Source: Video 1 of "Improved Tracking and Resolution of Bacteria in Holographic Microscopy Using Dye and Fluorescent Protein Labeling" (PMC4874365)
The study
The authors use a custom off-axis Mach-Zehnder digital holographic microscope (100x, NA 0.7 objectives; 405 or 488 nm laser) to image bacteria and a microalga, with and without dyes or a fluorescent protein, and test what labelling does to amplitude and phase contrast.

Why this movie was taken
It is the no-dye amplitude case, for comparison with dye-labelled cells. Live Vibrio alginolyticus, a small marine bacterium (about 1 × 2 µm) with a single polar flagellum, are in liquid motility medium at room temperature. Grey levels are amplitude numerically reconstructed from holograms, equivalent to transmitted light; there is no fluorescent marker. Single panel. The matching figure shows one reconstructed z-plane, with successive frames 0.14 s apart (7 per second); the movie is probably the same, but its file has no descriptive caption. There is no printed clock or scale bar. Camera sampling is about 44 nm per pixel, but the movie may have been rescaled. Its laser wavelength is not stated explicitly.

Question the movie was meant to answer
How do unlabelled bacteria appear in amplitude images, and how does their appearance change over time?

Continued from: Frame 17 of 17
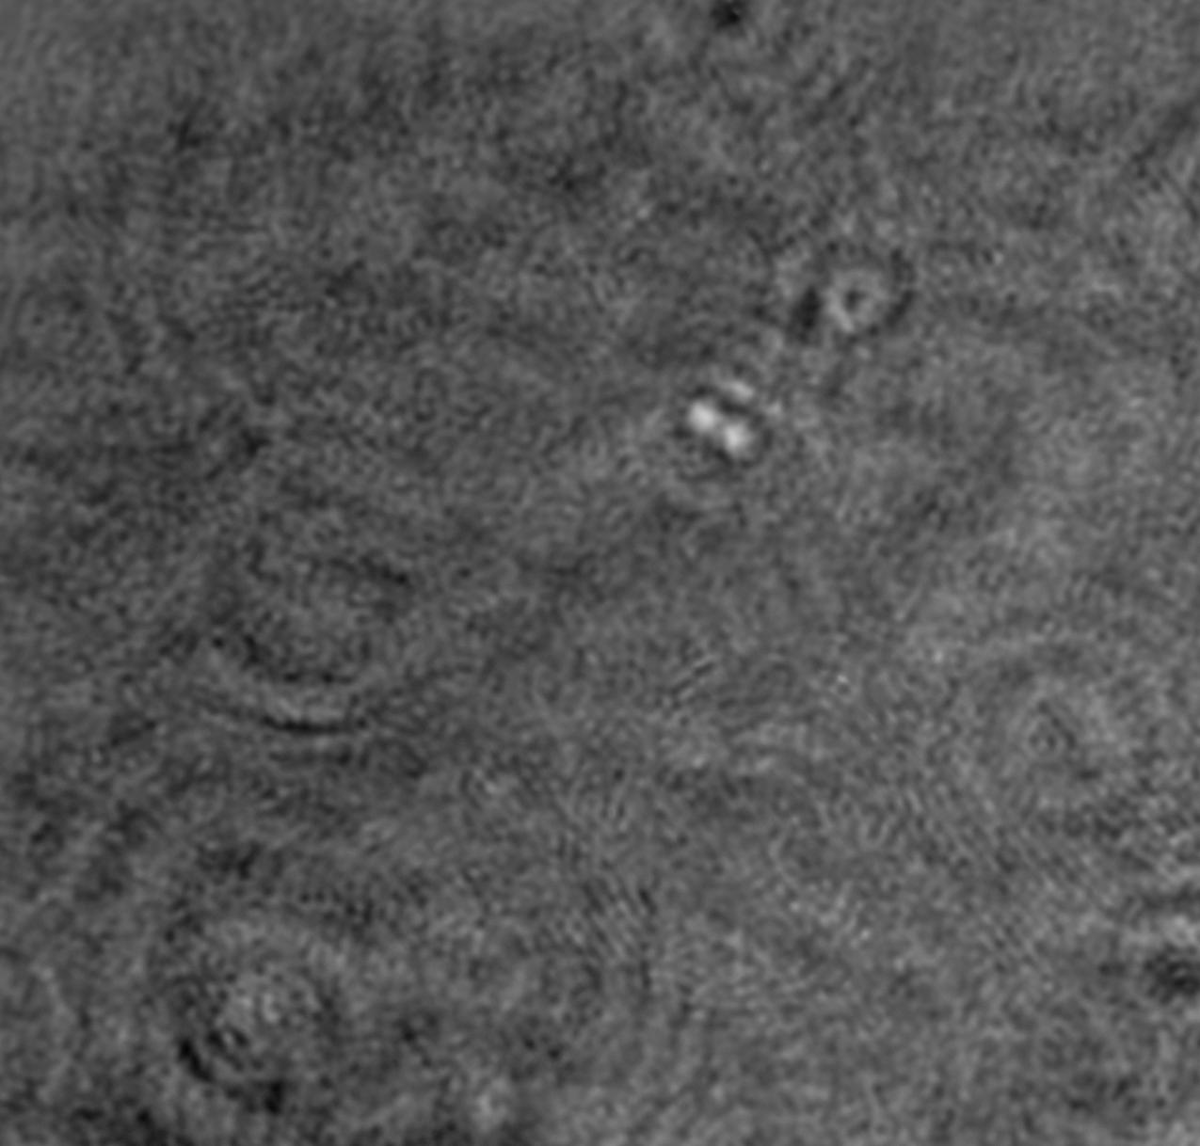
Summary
*Vibrio alginolyticus* swims by turning one polar flagellum with a sodium-driven motor. Drag stops so small a cell almost at once, so travel beyond Brownian jostling requires continuous drive, or flow.

Five of the 17 frames are exact repeats (3, 6, 9, 13 and 16), so the movie holds 12 time points spanning about 1.6 s at 0.14 s each. One bacterium enters near the large ringed pattern (frame 1, 0 s) and leaves across the field (frame 17, 1.6 s). At 44 nm sampling its path is about 58 µm, averaging near 37 µm/s: about 40 µm/s to frame 10, then about 30–35 µm/s in the plane, perhaps because it also moves in depth. Its path bends gently, with no obvious flick or lasting reversal. Its body is a bright rod at frame 5 (0.4 s), compact at frame 10 (0.9 s), broken up by frame 12 (1.1 s) and dark at frame 17, as expected from changing depth and tilt.

Other cells probably swim too. A very faint set of broad rings crosses the field from frame 5 to about frame 14 at roughly 55 µm/s, a clearer ring enters in frames 15–17 at about 50 µm/s, and a dark-centred pattern moves in from the far edge at about 18 µm/s. Their headings differ, and two neighbouring cells stay near their starting places, so shared flow is an unlikely explanation.

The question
Unlabelled bacteria near the reconstructed plane appear as small bright rods or paired lobes with dark rims (frames 1, 5, 10). Others appear as faint rings or broken patterns, and the swimmer ends as a dark spot (frames 12, 17). Their appearance changes within a few frames, far too fast for growth or division, so depth and tilt probably dominate. Even the cells that stay put fluctuate. Cells far from the plane can be nearly invisible until the static background is discounted.

The movie answers the question partly. It shows clearly that amplitude visibility is weak and unstable, but a single plane cannot separate depth from tilt. The faint swimmer's identity in frames 11–14 rests on path continuity, and there are no dyed cells here for comparison.

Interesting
1. The swimmer's heading turns roughly 50° one way by frame 7, then about 30° back by frame 17, without a visible reversal. Motor intervals in this species average about 0.3 s [PMC4640873], so a 1.6 s run is unusually long. The opposite turns fit wandering better than steady circling near a surface. Confidence is moderate, because depth is unknown, reversals shorter than 0.14 s could hide, and this is one cell. Fast three-dimensional tracking of many cells, with stained flagella, could separate wandering, reversals and flicks.

2. The brighter member of the pair ends within about half a micrometre of its start and its axis swings through less than 30°, whereas its neighbour shifts by about 1.3 µm. A free cell would typically diffuse a micrometre or more and turn further, so the brighter cell may be tethered. Confidence is low to moderate, from one cell. Longer tracking under gentle flow, with flagellar mutants, would test attachment and what mediates it.

3. That cell's two lobes stay distinct, 1.6–1.8 µm apart, at every time point. Such persistence leaves a real constriction possible; division, uneven cytoplasm and diffraction could all produce it, and confidence is low. Refocusing through depth, membrane and DNA stains, and following the cell for a generation would distinguish them.

